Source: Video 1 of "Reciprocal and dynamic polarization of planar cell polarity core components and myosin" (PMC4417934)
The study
The authors examine how core planar cell polarity proteins, the actin/myosin cytoskeleton and nuclear position relate to one another in the notochord of ascidian embryos, a single row of 40 cells in the tail. They use tagged proteins, cytoskeletal inhibitors and a prickle mutant.

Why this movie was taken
It belongs to the tests of drugs that disrupt actin. A live embryo, about stage 23 according to the text, is in seawater with cytochalasin B (10 µg/ml in the methods). In untreated embryos at this stage the nuclei normally lie at the posterior end of the notochord cells. Single panel; green fluorescence marks notochord cells and is brightest in their nuclei. It is probably GFP driven by the brachyury promoter in a stable Ciona intestinalis line, but the caption does not name the marker. Anterior is not labelled. The movie covers 30 min, starting about 10 min after the drug was added; 63 frames, so roughly 30 s apart if evenly spaced. No clock or scale bar.

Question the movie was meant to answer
Does the position of the nuclei within notochord cells change during cytochalasin B treatment, and if so how?

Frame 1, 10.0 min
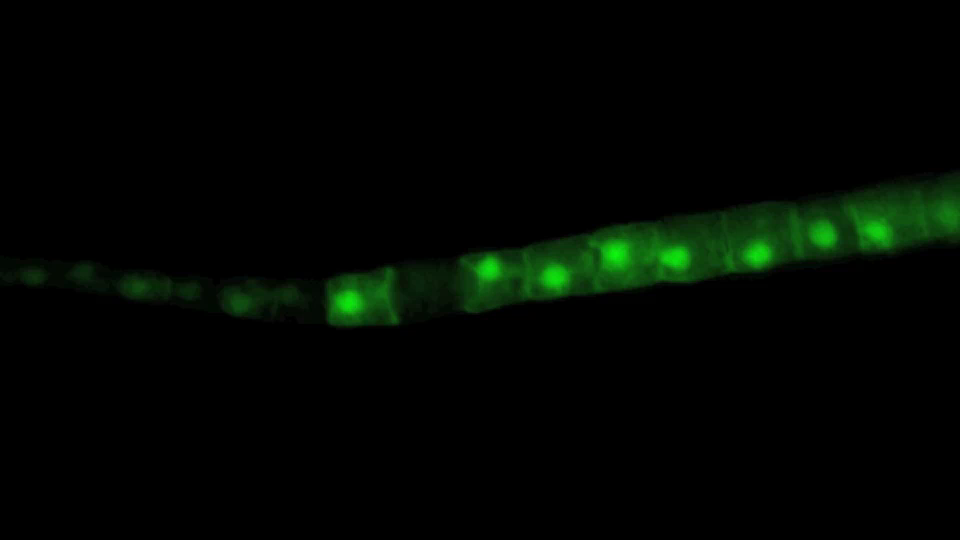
The notochord is a single file of cells that have intercalated and begun to lengthen along the tail, so each is now drum-shaped, about as long as it is wide, rather than a flat coin. Each cell is polarised along that axis: earlier work places the core polarity protein Prickle at its anterior face, while the nucleus comes to lie against the posterior one (PMC4892338, PMC3913557). Something must hold the nucleus off-centre, and cortical actomyosin, microtubules or both could do so. Cytochalasin B caps actin filament barbed ends and blocks their growth, so it tests whether this position needs continuous upkeep by actin.

Ten minutes into treatment, the row is intact and the nuclei still share a bias. In all eight brightly labelled cells that can be measured, they lie between the middle and the wall facing the thin, tapering end of the row, at about 23 to 44% of the cell's length from it. That taper is probably the tail tip, which would make the bias posterior. Only one nucleus, in the fourth bright cell past the dark one, abuts that wall, drawn out toward it; three lie close to mid-cell. Without a pre-drug frame I cannot say whether those three have already moved. The nearly dark cell that interrupts the bright stretch bulges into both its bright neighbours, perhaps because its pressure or cortical tension differs from theirs. Its darkness shows uneven expression, whether from a variegated stable line or mosaic transgenesis.

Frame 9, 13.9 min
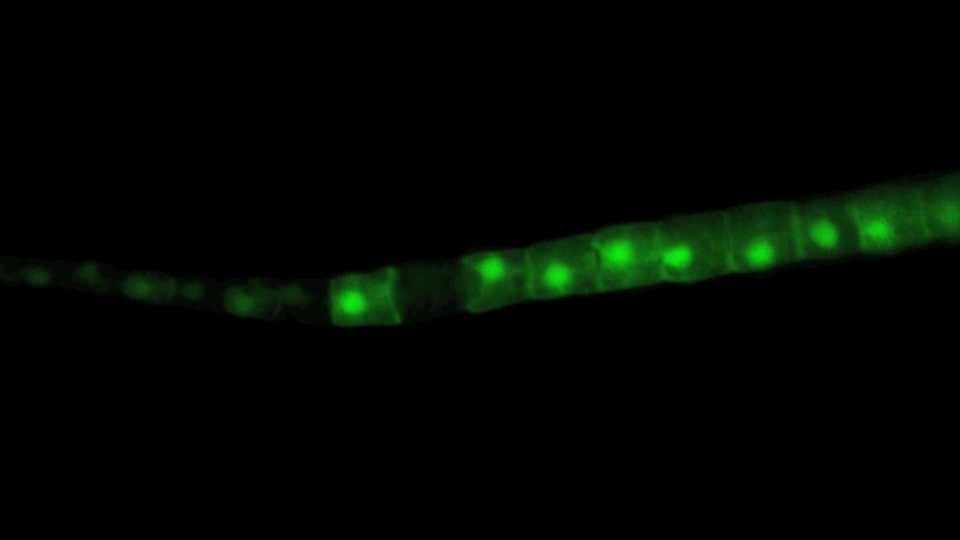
Nuclear position holds in most cells through this interval, about 14 minutes into treatment. In the bright cell beside the dark one, the nucleus keeps its distance from the wall on the tapering side, and the opposite wall stays bowed inward. The nucleus in the fourth bright cell past the dark one gains on its tapering-side wall by about 4% of its diameter, and one near the thick end edges toward the tail's midline by under a tenth. Both shifts are at the edge of what can be called, so blocking actin growth has not yet clearly released the nuclei. The drug may still be entering, existing filaments may be turning over slowly, or microtubules or another anchor may be holding them.

Nuclei and cell walls also slide together toward the thicker end of the row, three to four times farther near the thin end than near the thick one. The bright stretch therefore does not lengthen and may shorten very slightly, though bending or tilt could contribute. In other work, solvent-treated elongating Ciona notochord cells lengthened by about 39% in 45 minutes (PMC3913557), so the drug may already have stopped elongation, if cells of this age would otherwise still be growing longer. The row stays intact, with no visible rounding or separation of cells, so adhesion has not visibly failed.

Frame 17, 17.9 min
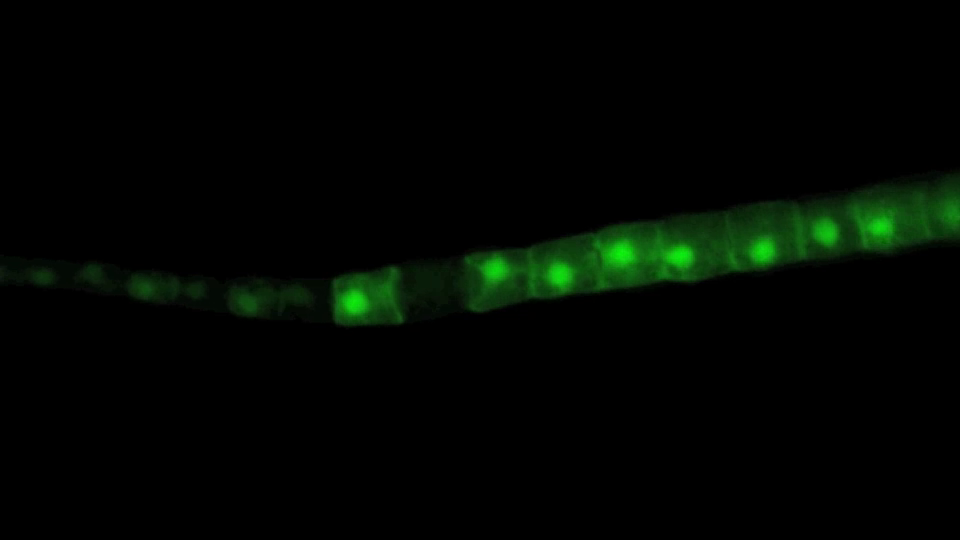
The first nuclei begin to shift toward the centres of their cells by about 18 minutes into treatment, while most still keep their off-centre positions along the tail. In the seventh bright cell past the dark one, toward the thick end, the nucleus moves off its tapering-side wall by nearly a tenth of its diameter, most of it in a step soon after 15 minutes. The nucleus in the fourth cell gains about half as much. The nucleus in the bright cell beside the dark one keeps its distance from both walls.

Sideways shifts are shared rather than confined to one cell. Three neighbouring nuclei near one flank at the thick end move toward the tail's midline by roughly 7 to 9% of a diameter, and two nuclei near the opposite flank, closer to the dark cell, move inward by a smaller amount. A slight roll of the tail would usually carry nuclei at the same depth the same way across it, so opposite inward shifts fit early loosening from the cortex somewhat better, though depth is unknown here.

Nuclei and cross-walls continue their shared slide toward the thicker end. Cell outlines and the bowed walls persist, so any loss of actin has not visibly altered cell shape, and the nuclei are not being carried by collapsing cells.

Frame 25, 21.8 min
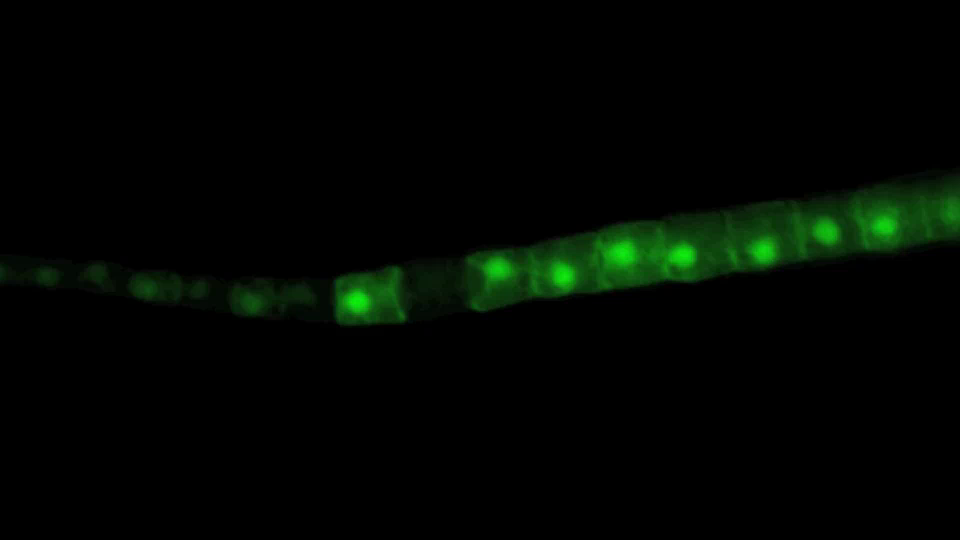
One nucleus is now clearly leaving its off-centre position about 22 minutes into treatment. In the seventh bright cell past the dark one, toward the thick end, the nucleus gains about 14% of its diameter on its tapering-side wall while the cell keeps its length within about 2%, so it moves through the cell rather than with it. Its distance to the next nucleus toward the thin end grows as well, which a shared slide would not produce. The fourth cell's nucleus gains a further twentieth of a diameter, and one between the dark cell and mid-row perhaps as much. If the taper is posterior, these movements run anteriorly.

The release is not shared by all. In the bright cell beside the dark one the nucleus hardly gains on its tapering-side wall, and the opposite wall stays bowed. The nucleus lying nearest the flank at the thick end makes no further inward movement.

This unevenness suggests that the hold fails cell by cell, perhaps as the drug enters or filaments turn over at different rates. A posterior hold that depends on actin would explain the direction, with the nucleus relaxing or being drawn back by microtubules. The fluorescence marks cells rather than filaments, so it cannot show whether the cortex has lost actin. The row continues its slow slide toward the thicker end, most clearly near the thin tip.

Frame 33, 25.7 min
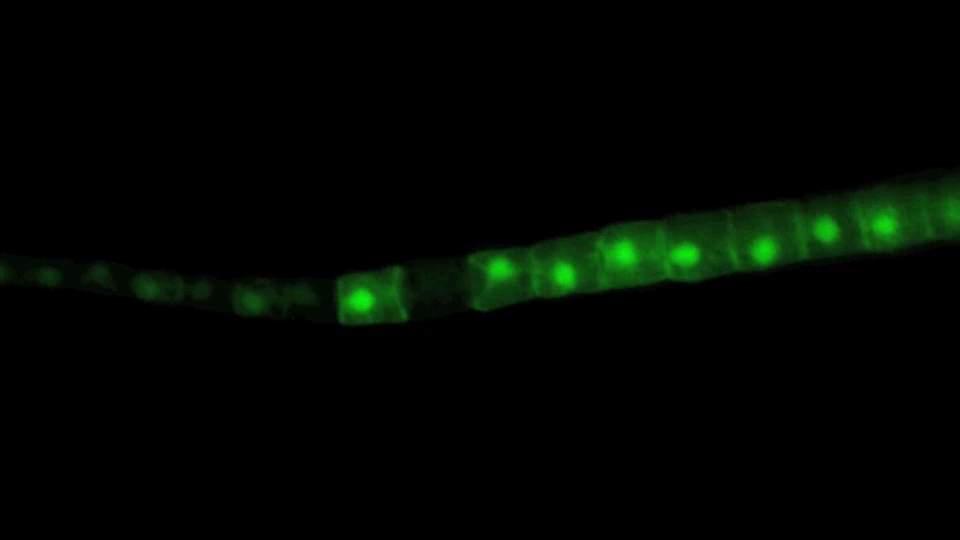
The nucleus in the bright cell beside the dark one starts to leave its off-centre position about 26 minutes into treatment. It moves off the tapering-side wall, toward mid-cell, by about 8% of its diameter, mostly after 24.5 minutes. The cell keeps its length, its square outline and its bowed wall, so the movement is not the result of the cell rounding up or collapsing.

This nucleus joins others that moved earlier. The mid-row nucleus in the fourth cell past the dark one gains a further 6% of a diameter, making about a fifth since 10 minutes. The nucleus in the seventh cell now pauses, having gained slightly more than that, and does not return to its wall. Two nuclei near the thick end keep edging from the flank toward the tail's midline.

The nuclei that move along the cell are those that began closest to their tapering-side wall, while those already near mid-cell mostly ride with their cross-walls in the shared slide. That is what would be expected if a presumed posterior hold is lost and a weak centring tendency, perhaps from microtubules or elastic cytoplasm, takes over. A nucleus would then slow as it nears the centre. The timing differs between cells, so the release is not coordinated along the row.

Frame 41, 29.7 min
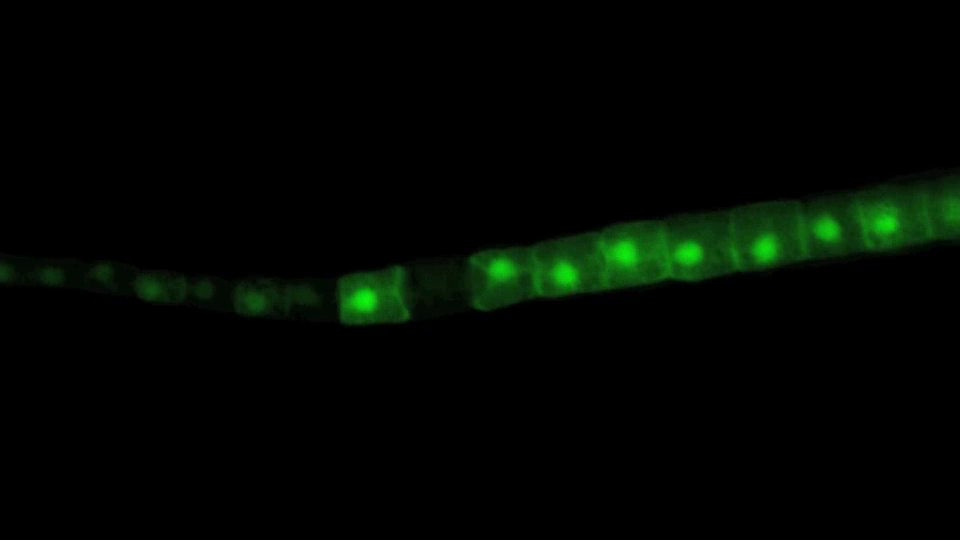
The mid-row nucleus in the fourth cell past the dark one makes its largest move of the recording so far, nearly 30 minutes into treatment. It gains about 14% of its diameter on its tapering-side wall, bringing its total since 10 minutes to about a third of a diameter. It also becomes rounder, having earlier been drawn out toward that wall. The rounding suggests that something had been pulling or squeezing the nucleus against the wall and has let go, although a change in the nucleus's tilt could look similar.

The nucleus in the bright cell beside the dark one keeps creeping toward mid-cell. It barely moves until about 27.7 minutes, then gains about a twentieth of its diameter. Both cells keep their lengths within about 1% and the bowed wall persists, so collapsing cells are not carrying the nuclei.

Toward the thick end, the nucleus that moved earlier holds its new axial position but continues inward from the flank. Others mostly slide with their walls.

If the taper is posterior, the axial shifts run anteriorly, consistent with a posterior hold that depends on actin. Whether microtubules draw the nuclei back or they simply relax cannot be told here. The slow, uneven response could reflect gradual loss of filaments.

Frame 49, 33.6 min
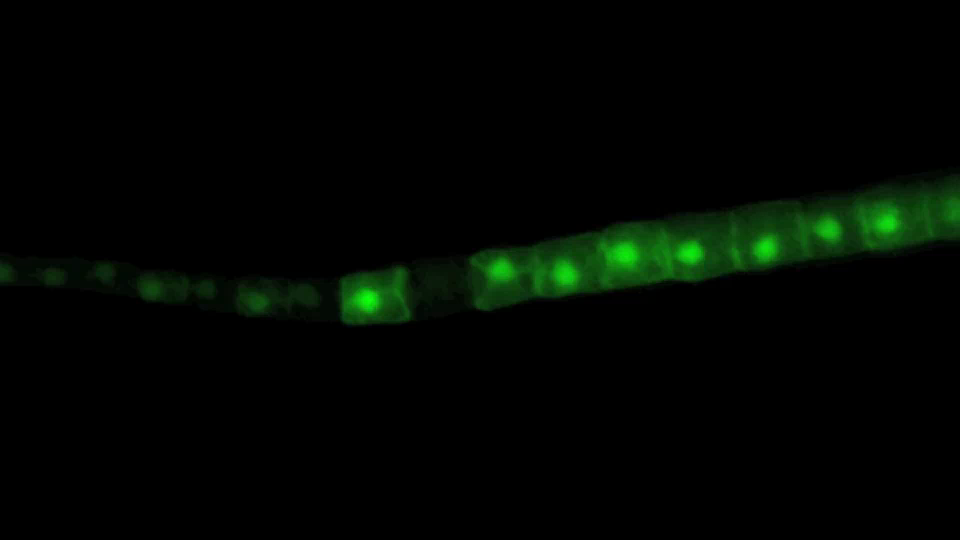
The nucleus in the bright cell beside the dark one makes its largest gain, about a tenth of its diameter off the tapering-side wall, by nearly 34 minutes into treatment. It hardly moves until about 31 minutes and then advances. The cell's length between its outer corners does not change, so the nucleus is moving within the cell and is not being displaced by stretching. The middle of the bowed wall advances somewhat more than its corners, so the gap between nucleus and bow closes less than the nucleus gains on the tapering-side wall. The bow may be flattening a little.

The mid-row nucleus in the fourth cell and the nucleus in the seventh have stopped moving along their cells. Each keeps the quarter to a third of a diameter it has gained, and neither goes on to the opposite wall. Several nuclei continue to edge a few per cent of a diameter from either flank toward the tail's midline.

The stop short of the far wall suggests that no strong force is driving the nuclei anteriorly. Lost actin support would more likely leave them in a viscous cytoplasm with a weak tendency to centre, while residual filaments or microtubules could set where they stop. The intact walls still argue against collapse of the cells.

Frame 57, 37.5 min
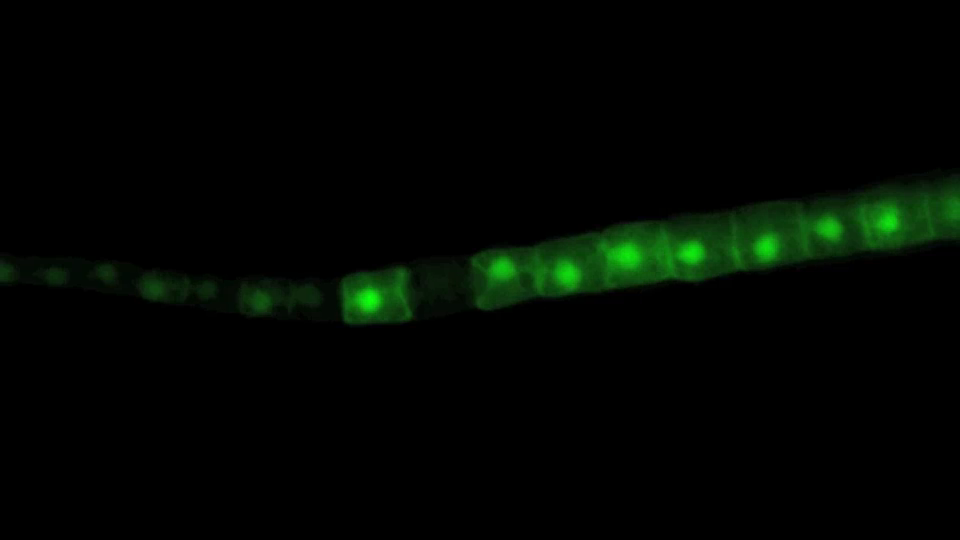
The nuclei have largely settled in their new positions about 37 minutes into treatment. In the bright cell beside the dark one, the nucleus makes no further net gain on the tapering-side wall, and the opposite wall stays bowed. The mid-row nucleus in the fourth cell past the dark one and the one in the seventh gain at most a few per cent of a diameter, too little to separate from measurement error in the first. Two neighbouring nuclei in the middle of the bright stretch travel toward the thicker end with the wall between them, and any excess is also too small to call.

The nuclei that moved have neither slipped back nor carried on to the opposite wall. Movement followed by a halt short of mid-cell fits loss of a posterior hold, if the taper is posterior, followed by a weak return toward the centre, better than steady transport to a new pole.

Small inward shifts from the flanks do continue, by about a twentieth of a diameter in two nuclei near the thick end and in one mid-row nucleus lying on the other side of the midline.

The cells keep their outlines and junctions. The nuclei are probably meeting viscous drag or resting in a balance of remaining supports, perhaps microtubules or residual filaments.

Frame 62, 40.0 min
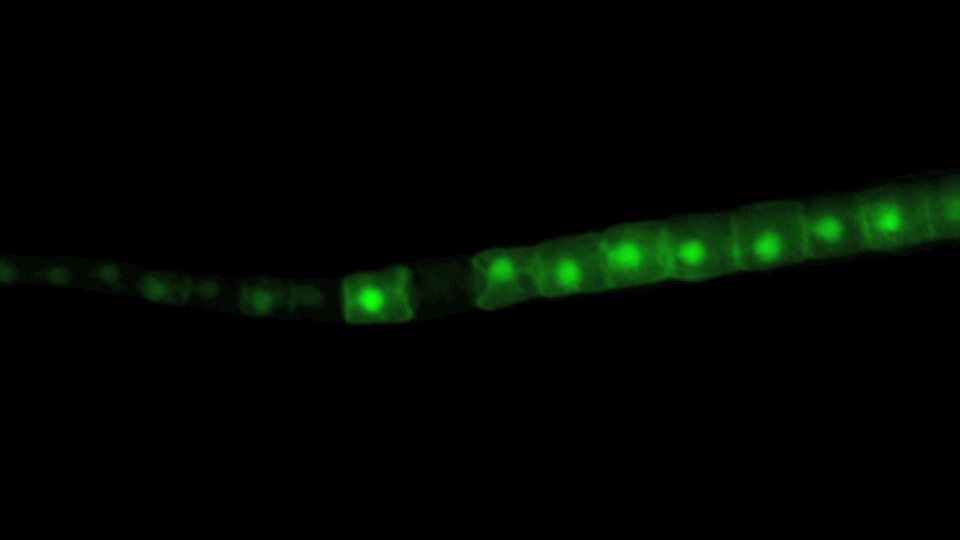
The nuclei end the recording about 40 minutes into treatment nearer the centres of their cells, after a slow, uneven shift rather than a fast or coordinated release. Over these last minutes they mostly ride with their cross-walls. In the bright cell beside the dark one, the nucleus adds at most about a twentieth of a diameter, mainly in the last half minute.

Three nuclei have moved clearly along their cells since 10 minutes: the one beside the dark cell by about a quarter of a nuclear diameter, the one in the fourth cell past it by about a third, and the one in the seventh by nearly 0.3. These three began closest to the tapering-side wall. The other five changed by less than a tenth. All eight still lie on the tapering side of mid-cell, but their spread has narrowed from 23 to 44% of cell length to about 34 to 44%.

If the taper is posterior, the moved nuclei went anteriorly, toward mid-cell, as expected if actin helps hold them back. Actin could share the anchoring with microtubules, and freed nuclei could lack a strong opposing force. The cells have not lengthened in 30 minutes. Without an untreated control or a view of the filaments, this movie alone cannot prove that the drug caused either change.

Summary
The notochord is a single file of cells in which each nucleus is held off-centre along the tail axis, normally posteriorly, by a mechanism that a later review still calls unclear (PMC7661463). At 10 minutes in cytochalasin B, all eight measurable nuclei lie on the side of mid-cell facing the thin end, which is probably the tail tip. Three that begin closest to that wall then leave it, at different times. The seventh bright cell past the dark one leads, mainly between about 15 and 22 minutes. The fourth moves steadily and fastest from about 25 to 29 minutes. The cell beside the dark one moves from about 24 to 34 minutes. Their gains are about 0.3, a third and a quarter of a nuclear diameter, and then largely level off. The other five change by less than a tenth. Cross-walls and cell outlines persist to 40 minutes, so the nuclei shift inside intact cells. The whole row also slides toward its thicker end.

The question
Yes, nuclear position changes, slowly and unevenly. The nuclei nearest the tapering-side wall move toward mid-cell, anteriorly if the taper is posterior, and none crosses the middle. The nuclei converge from 23 to 44% of cell length to about 34 to 44%, which looks more like release and partial centring than transport to the other pole. In a companion recording of an embryo after cytochalasin B was removed, nuclei move the opposite way, to what its caption calls the posterior poles, and some flatten there. In three isolated cells there they went from roughly 0.6 to 0.75 to 0.8 of cell length. Together the two movies fit a posterior position that needs actin for upkeep and can be rebuilt. Without a vehicle control, pre-drug frames, an anterior label or a filament marker, this movie alone cannot establish cause or mechanism.

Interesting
1. Nuclei near both flanks also move toward the tail's midline, by up to about a third of a diameter near the thick end and less on the other side. Loss of the hold may let nuclei centre in all directions. Inward movement from opposite flanks is harder to explain by tail roll, but depth is unknown, so confidence is moderate. Z-stacks with a membrane marker, with and without nocodazole, would test it.

2. The cells fail to elongate. The thin end of the bright stretch slides over twice as far as the thick end, so the stretch shortens by about 1.7% in 30 minutes, whereas solvent-treated elongating cells lengthened by about 39% in 45 minutes in other work (PMC3913557). Equatorial actomyosin contraction drives that elongation there, so its loss is a likely cause. The small shortening could be bending or tilt. Three-dimensional cell lengths in drug and vehicle at this stage would decide.

3. The dark cell bulges into both its bright neighbours throughout. Unequal pressure, adhesion or drug-resistant cortex could maintain the bulge. Its persistence is clear, its cause a guess. Laser cutting of either wall, with filament imaging, would test whether tension remains.

